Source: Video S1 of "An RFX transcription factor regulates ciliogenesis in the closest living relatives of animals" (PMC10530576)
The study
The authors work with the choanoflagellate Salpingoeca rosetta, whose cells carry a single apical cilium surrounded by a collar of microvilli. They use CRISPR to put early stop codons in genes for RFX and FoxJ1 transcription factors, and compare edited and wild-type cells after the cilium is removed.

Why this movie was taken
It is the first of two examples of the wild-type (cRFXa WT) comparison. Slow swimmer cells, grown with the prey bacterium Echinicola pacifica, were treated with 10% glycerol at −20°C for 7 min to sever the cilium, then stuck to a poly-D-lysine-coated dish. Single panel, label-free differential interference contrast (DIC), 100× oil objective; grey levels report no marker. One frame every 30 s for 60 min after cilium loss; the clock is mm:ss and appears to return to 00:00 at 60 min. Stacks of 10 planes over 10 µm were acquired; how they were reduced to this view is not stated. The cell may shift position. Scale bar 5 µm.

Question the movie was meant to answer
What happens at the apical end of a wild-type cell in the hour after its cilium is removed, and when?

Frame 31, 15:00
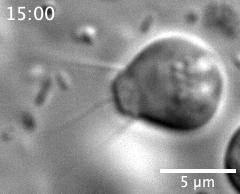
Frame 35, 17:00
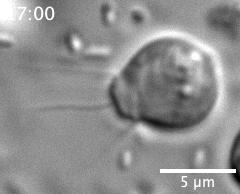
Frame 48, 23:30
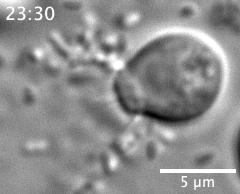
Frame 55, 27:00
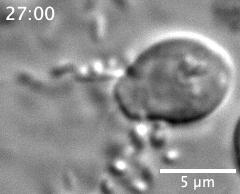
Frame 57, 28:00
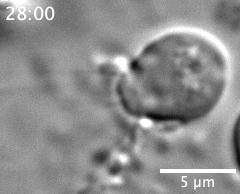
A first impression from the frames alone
Switch from a still, straight cilium to an untraceable one, with prey capture starting almost at once. Up to about 16:00 the cilium is a single sharp line that only changes angle between frames. At 17:00 it is wavy, and by 18:00-19:00 it blurs into faint double or curved lines and is then lost. Prey start to line one flank from 18:00 and the other from 20:00; before that, bacteria drift past without collecting, although collar processes are already present. The near coincidence suggests that effective beating and feeding current begin abruptly at about 5-6 µm rather than scaling with length from the first stub. This would imply a length or assembly threshold, such as dynein or central-pair loading, for useful motility. Beating is inferred, because 30 s sampling cannot resolve it.

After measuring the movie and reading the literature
Regrown cilium starts waving as feeding begins
In one of two filmed wild-type cells of this single-celled relative of animals, bacteria began to line the feeding collar within about three minutes of the regrowing cilium changing from a mostly straight rod to a bent, blurred one, a link the authors already report; beating itself was not filmed.

What could not be tested comes first: no beat was filmed and no flow was traced, so the cause is inferred, and only two wild-type cells are available.

A choanoflagellate feeds by beating its cilium, which draws water and bacteria against the collar. The question is whether feeding resumes abruptly when the regrowing cilium reaches a certain size.

In Video S1 (one cell) the sequence is real. By eye, the cilium lengthens from about 1.5 µm at 08:00 to at least 5.6 µm at 16:00. It swings, but clear bends are slight and seen in only 2 of 18 frames (17-34). From 17:00 to 19:00, 3 of 5 frames show a curved or doubled line, and from 19:30 it cannot be followed. A straight distal part reappears late. Upper-flank bacterial contrast rises from about 10% to over 50% of pixels, with a change point at 18:00; the lower flank from about 5% to over 40%, change point 20:00. Rim sharpness is stable, so the whole cell did not defocus, although whole-field sharpness dips slightly. A patch above the cell also filled for a time, mostly later than the flank, so crowding contributes.

An effective beat and feeding current is the best explanation. The 5 ms exposure makes straight and wavy snapshots informative.

The 5-6 µm threshold is weak: one of two wild-type cells speaks against it. In Video S2 the first cilium reaches about 7 µm by 28-30 min with neither flank lined; it later looks about 2 µm long, lengthens again, and both flanks are lined from about 46 min. This counterexample is itself imperfect: the lower flank gathered some bacteria from about 31:30, when that cilium was about 8 µm, and kept them while it was short, and the cell tilted. Mutant cilia appear bent at about 4-5 µm and perhaps 2-3 µm, with prey too scarce to test capture. A threshold, gradual growth of flow, crossing of the collar rim and a separate switch cannot be told apart. Dynein and central-pair loading are untested.

The authors already state, citing 21:00 here and 47:00 in S2, that bacteria do not accumulate until the cilium is "fully grown and begins to beat". Figure 2 and the supplementary Figure S2 page plot completion and collapse, not beating or capture against length. A minimum useful length is an existing idea in Chlamydomonas, and flow-driven capture in S. rosetta is established. What remains is a rough length, about 5-7 µm, at capture in two cells.

Verdict: observation confirmed, core reading sound but already reported, threshold not supported.

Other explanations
1. Gradual rise of beat and flow with length that looks sudden because capture needs a minimum current or needs the cilium near the collar rim. This is a version of the beating explanation, not an alternative to it, and is not separable here (about 45% as the reason for the abruptness). For: slight bends at frames 29 and 32; short bent mutant cilia. Against: few visible bends before frame 35.
2. A bacteria-rich patch, or current from the large out-of-focus body that appears at frame 31 and then sits at upper left (about 12% as main cause). For: top patch rises 6% to 31%. Against: its sustained rise (frame 42) follows the upper-flank change point (37), both flanks load, and loading continues after the top patch empties at frame 54.
3. Focus or rotation hides the cilium (about 5% as main cause, contributes to the blur). For: whole-field Laplacian falls slightly; distal cilium reappears later. Against: rim sharpness stable, waviness at frame 35, prey lining.
4. Recovery of collar stickiness after glycerol, independent of the cilium (about 3%). Not excluded; against it is the coincidence with waviness in this cell.
5. Length threshold alone (about 15%, a version of the beating explanation): 1 of 2 wild-type cells against.

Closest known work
Nearest: PMC10530576 (opened), the source paper: same movie, same claim that capture waits for a grown, beating cilium. Left as new: only rough length readings (capture begins at a visible length of about 5-7 µm in 2 of 2 wild-type cells, against a 19.7 µm mean full length) and the S2 sequence that speaks against length alone.
PMC12709253 (opened): Chlamydomonas; isolated cilia shorter than about 5 µm did not reactivate, and it cites Bottier et al. that a single cilium of 4 µm or less cannot rotate the cell body. Same idea of a minimum length for a useful beat; different organism, no feeding.
PMC4012994 (opened): S. rosetta prey capture by flagellar flow onto the collar; no regrowth in the passages read.
PMC5964098 (not opened): tip development of regrowing motile cilia in deciliated protists.

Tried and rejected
Automatic ridge tracing of length in S1 and S2 gave inconsistent values (0.5 µm beside plainly longer cilia); replaced by by-eye readings. Straight-line score rises after about frame 40 because bacteria mimic lines. Wake object count too noisy to date flow. S3 and S4 as prey controls rejected: few bacteria. Defocus of the whole cell tested and not supported by rim sharpness, though whole-field Laplacian falls slightly. A fixed 5-6 µm threshold rejected as the favoured reading: 1 of 2 wild-type cells speaks against it.

